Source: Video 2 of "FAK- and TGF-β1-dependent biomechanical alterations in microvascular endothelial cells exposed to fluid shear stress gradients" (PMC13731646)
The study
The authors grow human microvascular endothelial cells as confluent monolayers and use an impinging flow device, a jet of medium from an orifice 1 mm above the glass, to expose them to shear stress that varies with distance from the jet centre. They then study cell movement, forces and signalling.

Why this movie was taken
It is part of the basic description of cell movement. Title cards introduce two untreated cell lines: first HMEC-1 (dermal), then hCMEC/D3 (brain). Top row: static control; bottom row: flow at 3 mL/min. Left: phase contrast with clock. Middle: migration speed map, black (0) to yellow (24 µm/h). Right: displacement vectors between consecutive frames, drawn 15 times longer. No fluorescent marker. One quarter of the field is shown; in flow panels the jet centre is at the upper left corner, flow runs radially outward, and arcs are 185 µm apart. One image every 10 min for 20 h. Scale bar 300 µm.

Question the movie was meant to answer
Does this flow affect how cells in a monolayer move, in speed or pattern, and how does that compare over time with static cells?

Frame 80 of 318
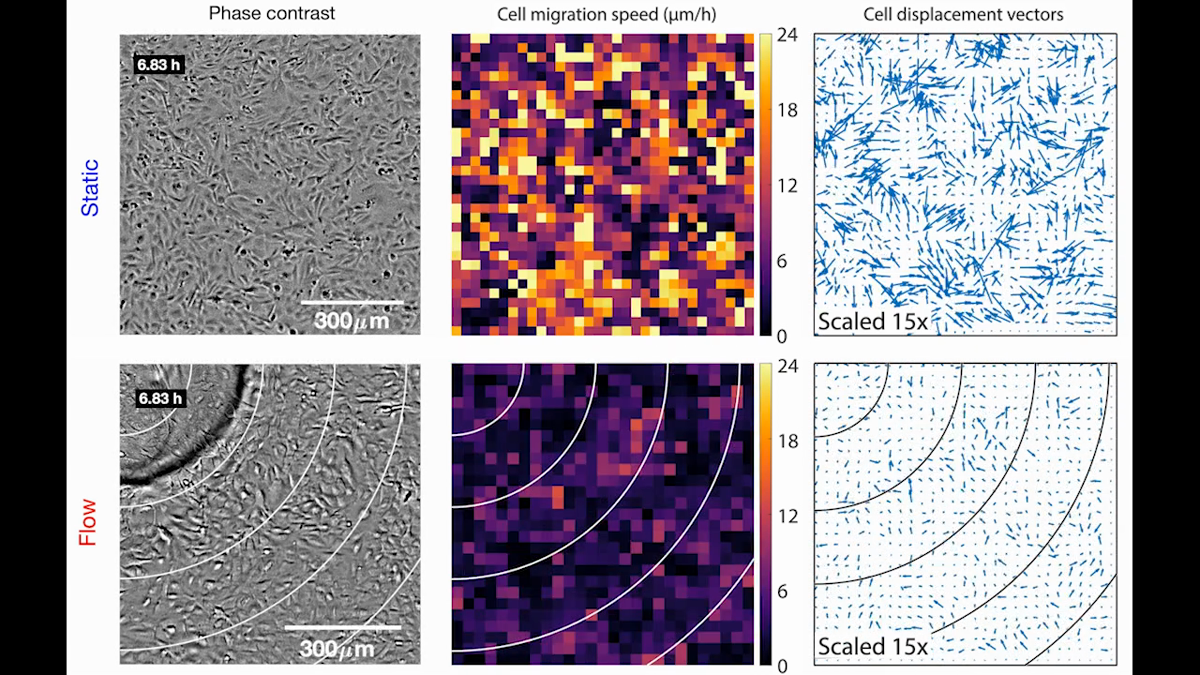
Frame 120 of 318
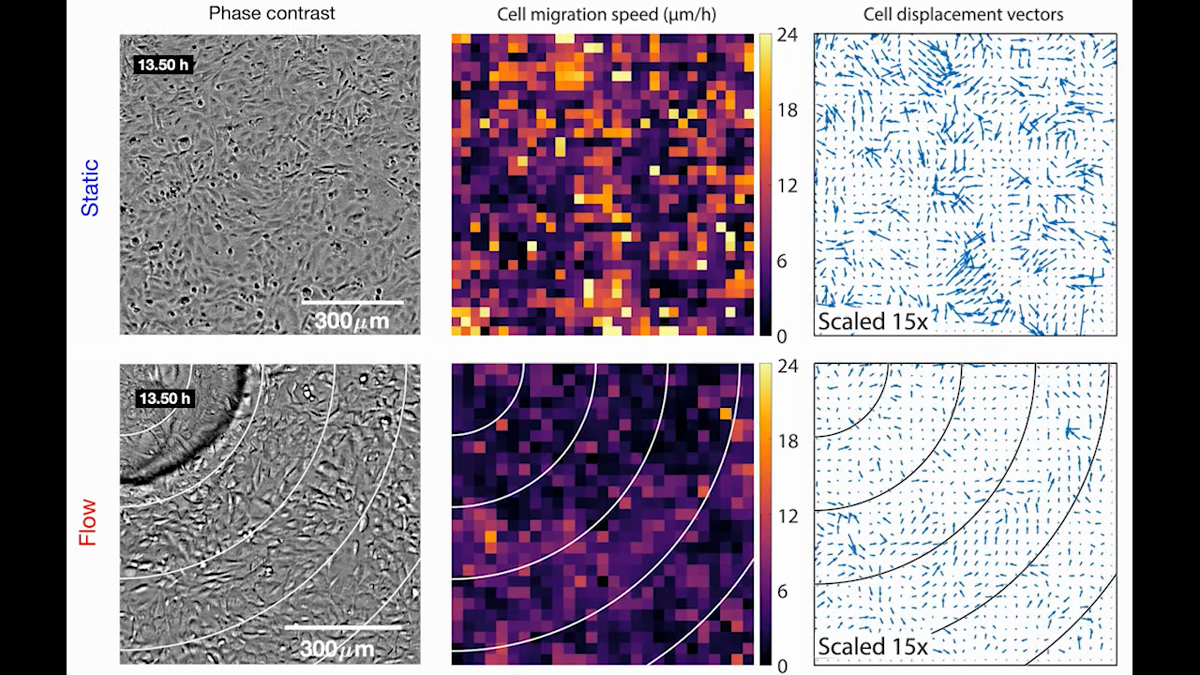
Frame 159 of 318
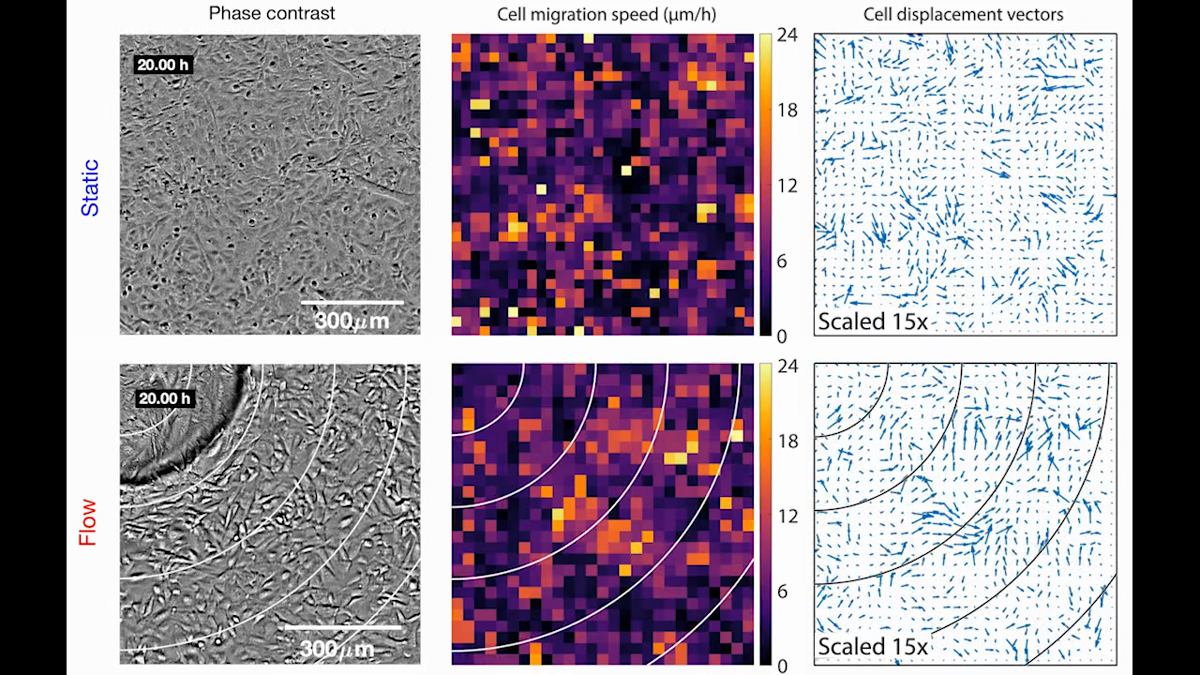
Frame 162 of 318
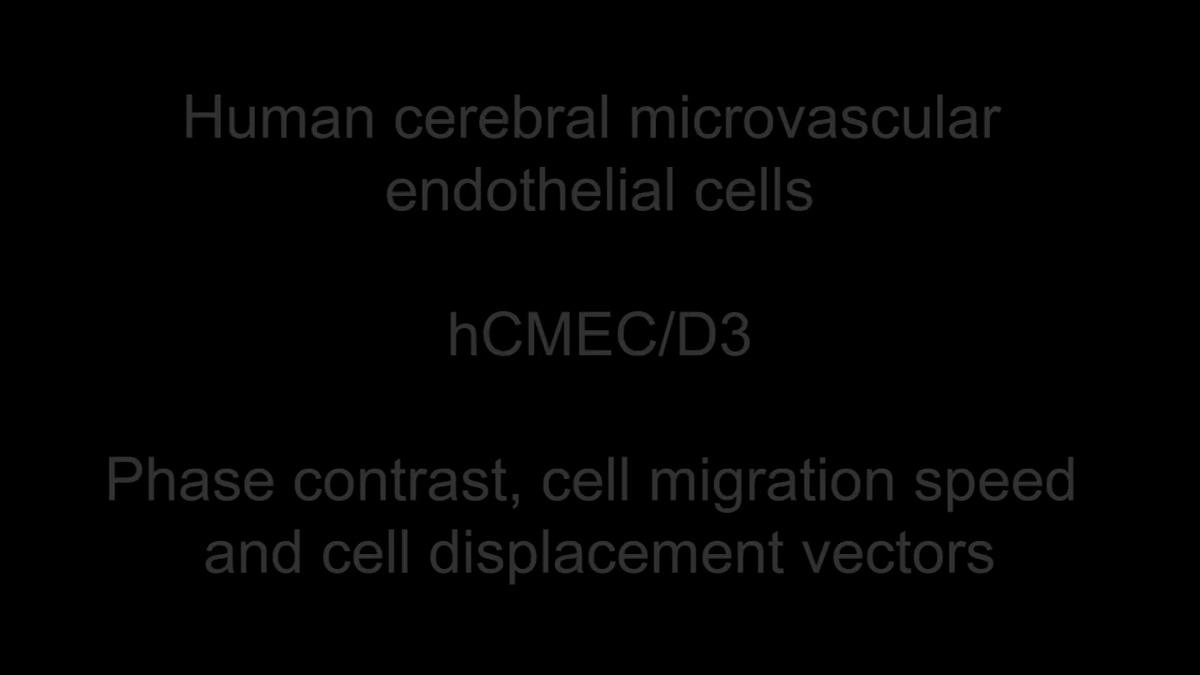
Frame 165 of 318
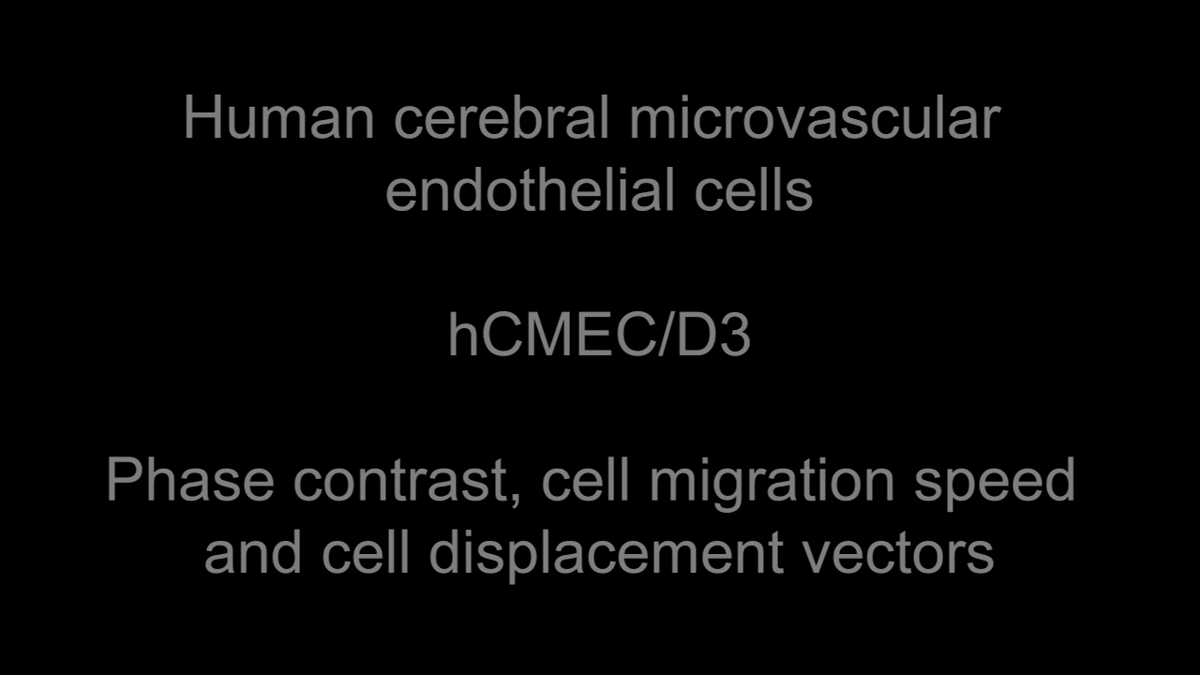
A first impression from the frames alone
Cells beside the stagnation point are as quiet as cells at higher shear. In frames 46 to 120 (HMEC-1) and in the quiet intervals of hCMEC/D3 (frames 209, 218, 239), the speed map under flow is low at every radius. It shows no step at the first arc or at the imaged orifice edge. Wall shear under an impinging jet should approach zero at the centre and peak farther out, so a simple dose response to shear should leave a more motile island resembling the static sheet. None is seen. My inference is that the restraint is either relayed through junctions from sheared neighbours, saturates at very low shear, or is not caused by shear. Perfusion also washes away autocrine factors such as ATP or growth factors, renews medium, and can change temperature and pressure. A lower tracking signal throughout the flow device is the dull alternative, although the changed illumination under the orifice leaves no mark on the map.

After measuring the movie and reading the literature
Cells by the jet centre stay equally slow
In both filmed cell sheets under a jet of fluid, cells beside the jet centre, where drag should be smallest, moved as slowly as cells farther out, but whether drag itself slows them is not settled.

A jet on a plate leaves a stagnation point with almost no wall shear, a peak around 185-370 µm, and fading shear beyond. If speed fell in proportion to shear, a motile island should remain at the centre. The deciding tests (perfusion without shear, recirculated conditioned medium, junction blockade, all replicates) are not in these movies, so the cause is open.

The observation holds in 2 of 2 Video 2 flow recordings, one quadrant each. HMEC-1 move at 4.2-4.6 µm/h in every ring (static 8.4-9.4), hCMEC/D3 at 2.8-3.4 (static 6.1-6.5). Centre over outside is 0.99 [0.93-1.04] and 1.11 [0.95-1.31]; a centre at static speed would stand far outside equal-sized patches. A slightly faster hCMEC/D3 centre is possible, and the point of zero shear, about one tracking window, is not resolved. My own phase tracking agreed in hCMEC/D3; in HMEC-1 it failed its injection test and gave a slower centre and hardly any static-flow gap.

Video 3 films the same cells before and after the pump starts, and splits. In hCMEC/D3 the acute fall is equal at all distances (0.74-0.76; static field 0.89-1.02). In HMEC-1 the centre fell less, acutely (0.91 [0.84-1.01] versus 0.73-0.84) and over 20 h (0.84 versus 0.66-0.69), as a weak dose response predicts. Even so, that centre ran at 2.7 against 2.4-2.5 µm/h. Speed recovered little after flow stopped.

Part of the gap may not be flow: before flow, the HMEC-1 device well already read about 3.5 against 5.5 µm/h, and hCMEC/D3 lower outside its centre (Supplementary Fig. 3C).

I favour, at about 40%, slowing that is not steeply graded by local shear, by saturation at low shear or a cause shared by the perfused well. One uniform-shear recording at 10 and 40 dyn/cm2 kept HMEC-1 at about 9-12 µm/h, which fits something particular to the device but is one recording. Relay through junctions is untested.

The paper gives average slowing and, by ring, inward drift that is missing at the centre. I found no speed-by-radius analysis, but main Figs 1-3 and the Supplementary Fig. 1 image were not seen. Reviewers raised the instant gap and stagnant secreted factors. The nearest paper opened, with equal PIV speed at 0, 4 and 12 dyn/cm2, has the insensitivity without the slowing. What is new is the radial profile, in four recordings of two lines, not its cause.

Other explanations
1. Device or optics baseline, about 25% as main cause, and likely a contributor. For: before flow, the HMEC-1 device well read 3.2-3.7 against 5.3-6.0 static; hCMEC/D3 lower outside 370 µm (5.4-5.8 against 7.4-8.2) but not at its centre. Supplementary Fig. 3C shows about 6.4 against 8.2, labelled ns, N=3. Against: speed falls when the pump starts outside the HMEC-1 centre and everywhere in hCMEC/D3.

2. Weak dose response, 15%. For: HMEC-1 Video 3 centre slows less. Against: flat Video 2 profiles, hCMEC/D3 Video 3, slow outer ring. A strong one (centre at static speed) is excluded at 100-185 µm in the recordings measured; not testable below about 60 µm.

3. Noise floor flattening the profile, 10%. Lag-1 correlation of tile speed 0.12-0.22 under flow; static 0.16-0.33. It could hide small differences, and an HMEC-1 centre near its floor both before and after flow could fake the weaker fall.

4. Junctional relay, 10%. The paper reports longer correlation length under flow; no junction test in the movies.

The first reader's three causes (relay, saturation, not shear) all remain untested.

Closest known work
Nearest opened: PMC5543552 (passages). Brain microvascular cells; PIV speed about 0.1 µm/min at 0, 4 and 12 dyn/cm2. Same: speed insensitive to shear magnitude. Differs: no slowing relative to static, uniform shear, no stagnation zone. Left as new: the radius-resolved speed profile across a stagnation zone, in 2 Video 2 and 2 Video 3 recordings.

PMC13731646 (source, opened): same data; average slowing and uniform-shear control reported.

PMC7005002 (passages): lymphatic cells; alignment spreads beyond a local shear gradient. Same: response not confined to local shear. Differs: alignment, not speed.

Source refs 9-11 (original impinging-flow papers) were not found and not read; they may hold radial speed data.

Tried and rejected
- Own block matching of the phase panels, 30 min lag. hCMEC/D3: flat, 2.6-3.2 µm/h, static 5.1-6.0; injected 2.0 px recovered as 2.01 (0.40 outside). HMEC-1: NOT flat (3.9 at 120-250 µm, 4.4 at 250-370, 6.4-6.8 outside; slower centre) and the static-flow gap almost vanished (static 7.1-8.1). The fixed orifice edge lies there, the static panel kept only 41-55% of windows, and the injection test failed (3.52 px inside, 4.11 outside), so it neither supports nor refutes. Nothing within 120 µm could be tracked.
- Withdrawn: my earlier remark that the HMEC-1 static centre also fell less. That point has no special meaning in a static well and excuses nothing.
- Orifice blinding the PIV: excluded for the hCMEC/D3 Video 3 well only (6.8 µm/h at 0-185 µm pre-flow). HMEC-1 pre-flow centre is about 10% below outside.
- Inside 60 µm: 4 tiles, not interpretable.

